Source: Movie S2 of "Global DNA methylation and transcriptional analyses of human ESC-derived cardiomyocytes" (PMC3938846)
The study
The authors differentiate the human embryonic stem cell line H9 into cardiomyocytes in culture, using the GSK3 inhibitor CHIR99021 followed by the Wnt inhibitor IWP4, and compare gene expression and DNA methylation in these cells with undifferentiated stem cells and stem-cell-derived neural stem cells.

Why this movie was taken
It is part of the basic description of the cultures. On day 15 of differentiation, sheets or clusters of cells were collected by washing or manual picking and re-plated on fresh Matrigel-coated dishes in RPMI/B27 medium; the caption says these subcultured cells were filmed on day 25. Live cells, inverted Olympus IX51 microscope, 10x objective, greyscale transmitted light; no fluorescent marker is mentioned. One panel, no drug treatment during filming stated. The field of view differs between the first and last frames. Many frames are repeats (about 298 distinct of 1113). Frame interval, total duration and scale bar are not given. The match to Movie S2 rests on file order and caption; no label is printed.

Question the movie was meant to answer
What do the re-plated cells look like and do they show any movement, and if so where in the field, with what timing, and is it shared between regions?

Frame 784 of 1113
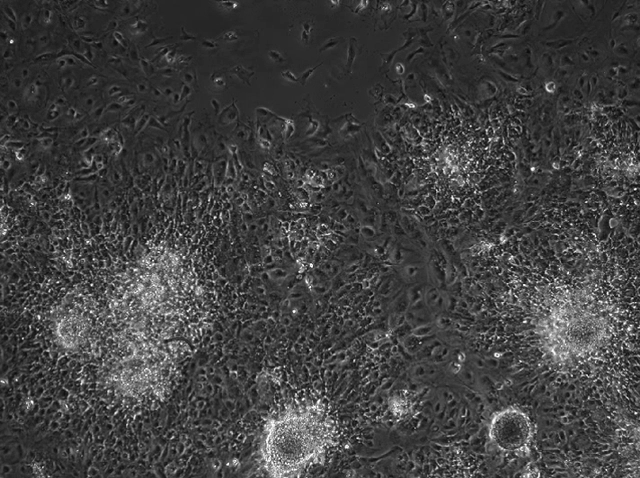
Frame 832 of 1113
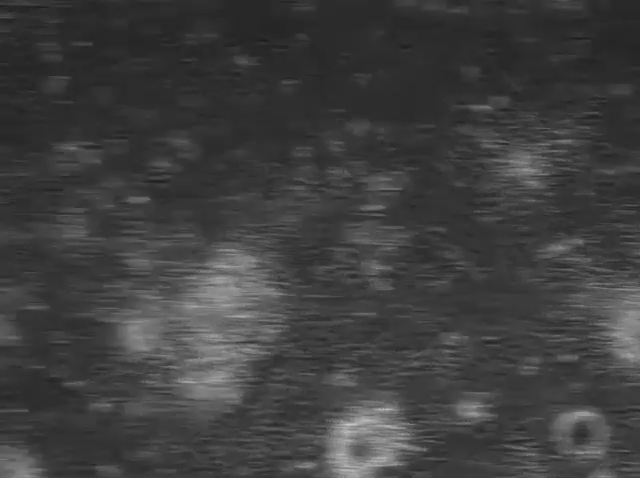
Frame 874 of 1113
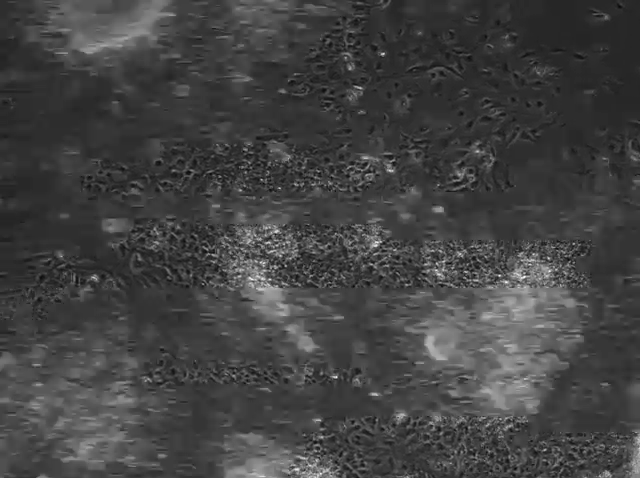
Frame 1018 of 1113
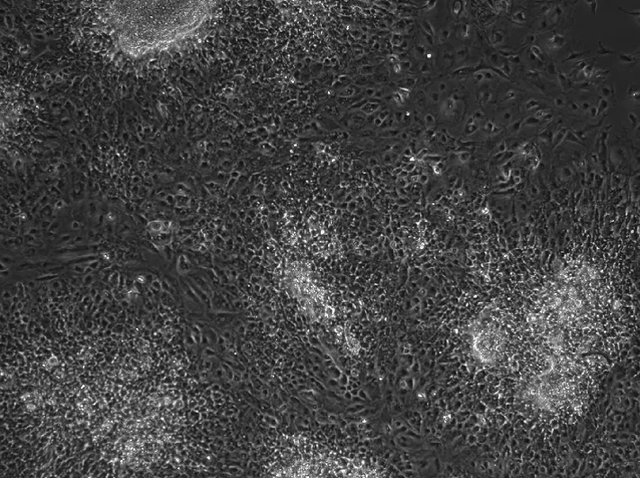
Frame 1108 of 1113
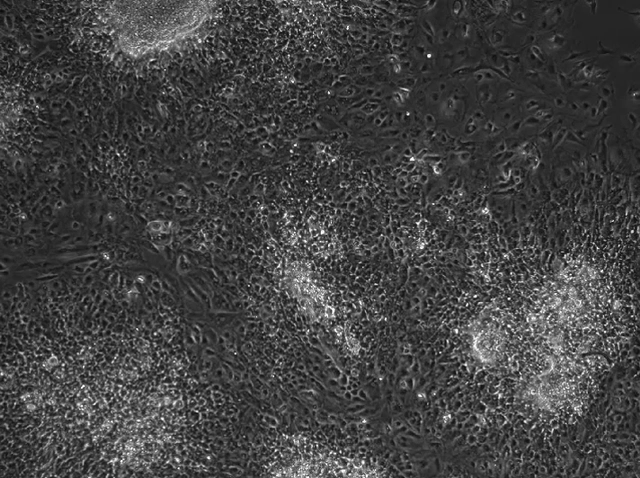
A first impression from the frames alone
Lobed mass repeatedly reaches half its shift about 16-20 frames after the mound touching it. In four beats, and in two fields of view, the side mound shortens early while the adjoining lobed mass starts near the same time but rises slowly and peaks late (near 805 in the beat starting at 778, when the rimmed mound peaked near 797). Recurrence in both views makes it a property of the tissue. The lag is about a fifth of the cycle, far longer than the spread among separated mounds. Inference: either excitation crosses the mass slowly (poor coupling, non-muscle cells, layered tissue) or the whole mass is excited promptly but shortens slowly because it is thick or less mature. The early start with a slow rise slightly favours slow or staggered shortening over a single delayed entry.

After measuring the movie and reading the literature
Late heart-tissue shift comes from uneven relaxation
In all four beats measured, a lobed clump of human heart cells only seems to move late: its lobes shorten nearly in step with the neighbouring mound and their motions cancel, until one lobe lets go first and the middle jumps.

No voltage, calcium or force was recorded, so the cause of what follows is inferred; the motion is measured in one clump, over four beats in two views.

Re-plated cardiomyocytes derived from human embryonic stem cells beat in clumps joined by a flat layer. The first reader saw a lobed mass reach half its shift 16-20 frames after a small mound touching it, and proposed slow conduction or slow shortening.

The lag can be reproduced. Boxed as one object, the mass reaches half its net displacement 20, 22, 22 and 22 frames after the mound (4 of 4 beats), whichever flow window is used. But the lobes are not late. The upper lobe, lower lobe and right edge reach half-rise within 2 frames of the mound in 4 of 4 beats. A synthetic 18-frame delay was recovered as 16-18 frames, so a true delay would have shown. Some tissue is late: 16-39% of blocks, mainly the core between the lobes.

Strain explains this. Lobes and mound shorten by about 1-3% in area while the core stretches by about 1%, in 4 of 4 beats. Because the lobes pull in different directions, net motion of the mass is only 0.16-0.27 of its mean local motion, against 0.72-0.86 for the mound. It rises to 0.42-0.68 when the lower lobe lengthens while the upper is still short and the core jumps (4 of 4). Synthetic lobes that start together but release 6 frames apart give a 16-18 frame net lag; releasing together gives none.

Some measurements cut the other way. The synthetic shift is smaller than the real one, so the core jump matters too. In view 3 the upper lobe tightens further at the jump, which late active shortening could also give. Release of the lower lobe precedes the mound by one sampled step in 3 of 4 beats. In view 4 the mound is first stretched, which makes its net motion look early. Simulated coding made no lag, though the real codec was not re-run.

S3 and another S2 field contain stretched beside shortening patches, without such a lag among three S3 clusters. The source paper reports no motion analysis in the passages and Figures 1-2 viewed. Multiphasic motion with stretched neighbours on rigid dishes is known (PMC9299844). What is left is a repeated order of release among lobes of one clump, and a warning that net motion can mimic conduction delay.

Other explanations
1. Slow conduction across the mass (about 4%). For: 16-39% of blocks, mainly core, are late. Against: the lower lobe's strain half-time precedes the mound's by 4-6 frames and the upper lobe's is within 2 (4/4). Decisive test, voltage or calcium imaging, cannot be run.
2. Slow mechanics of the whole mass (about 3%). For: mean motion magnitude lags 0-6 frames and plateaus creep up. Against: lobe half-rises within 2 frames of the mound (4/4); lower lobe early on and early off.
3. Late active shortening in the core or upper lobe (about 5%). For: core strain drops at the jump, briefly negative in view 4; upper lobe converges more in view 3. Against: coincides with lower-lobe lengthening and a one-way shift; core change is mostly return from stretch. Not excluded without calcium.
4. Video coding (about 3%). For: uneven block updates, sub-pixel motion. Against: simulated 16-pixel block-hold coding created no positive lag, -4 to 0 frames; same phase in 4 beats and two screen positions. The real codec was not re-run.

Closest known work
Nearest: PMC9299844 (opened): hiPSC-CM monolayers on rigid glass or plastic show multiphasic local contraction although action potentials are identical; in their model strong cells shorten while weaker neighbours are stretched. Same: regional stretch and multi-step displacement on a stiff dish. Left as new: one hESC-derived lobed clump in which the second step follows earlier release of one lobe, in 4 of 4 beats.
PMC7511828 (opened): motion vectors and field potentials in hiPSC-CM sheets; contraction order does not follow excitation, relaxation spreads from the centre, which may be passively stretched. Different: flat sheet, no lobes.
PMC13574337 (opened): sarcomere tug-of-war on stiff gels, largely stochastic. Different: scale, and here the order recurs in the four beats.
PMC8178324 (opened): interbeat intervals of clusters; no regional strain in the passages read.

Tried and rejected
Whole-mass conduction delay and slow rise, tested lobe by lobe. Pixel-difference timing: half-rise lag 2, 2, 0, 0 frames, so it is not the source of the claimed lag. Block-hold coding as its source: simulated, no positive lag. Second S2 field: unusable for strain because stage movement dominates near 489. S3 point strains near 10% not trusted; cluster averages used. S1: no usable beat signal in frame differences.

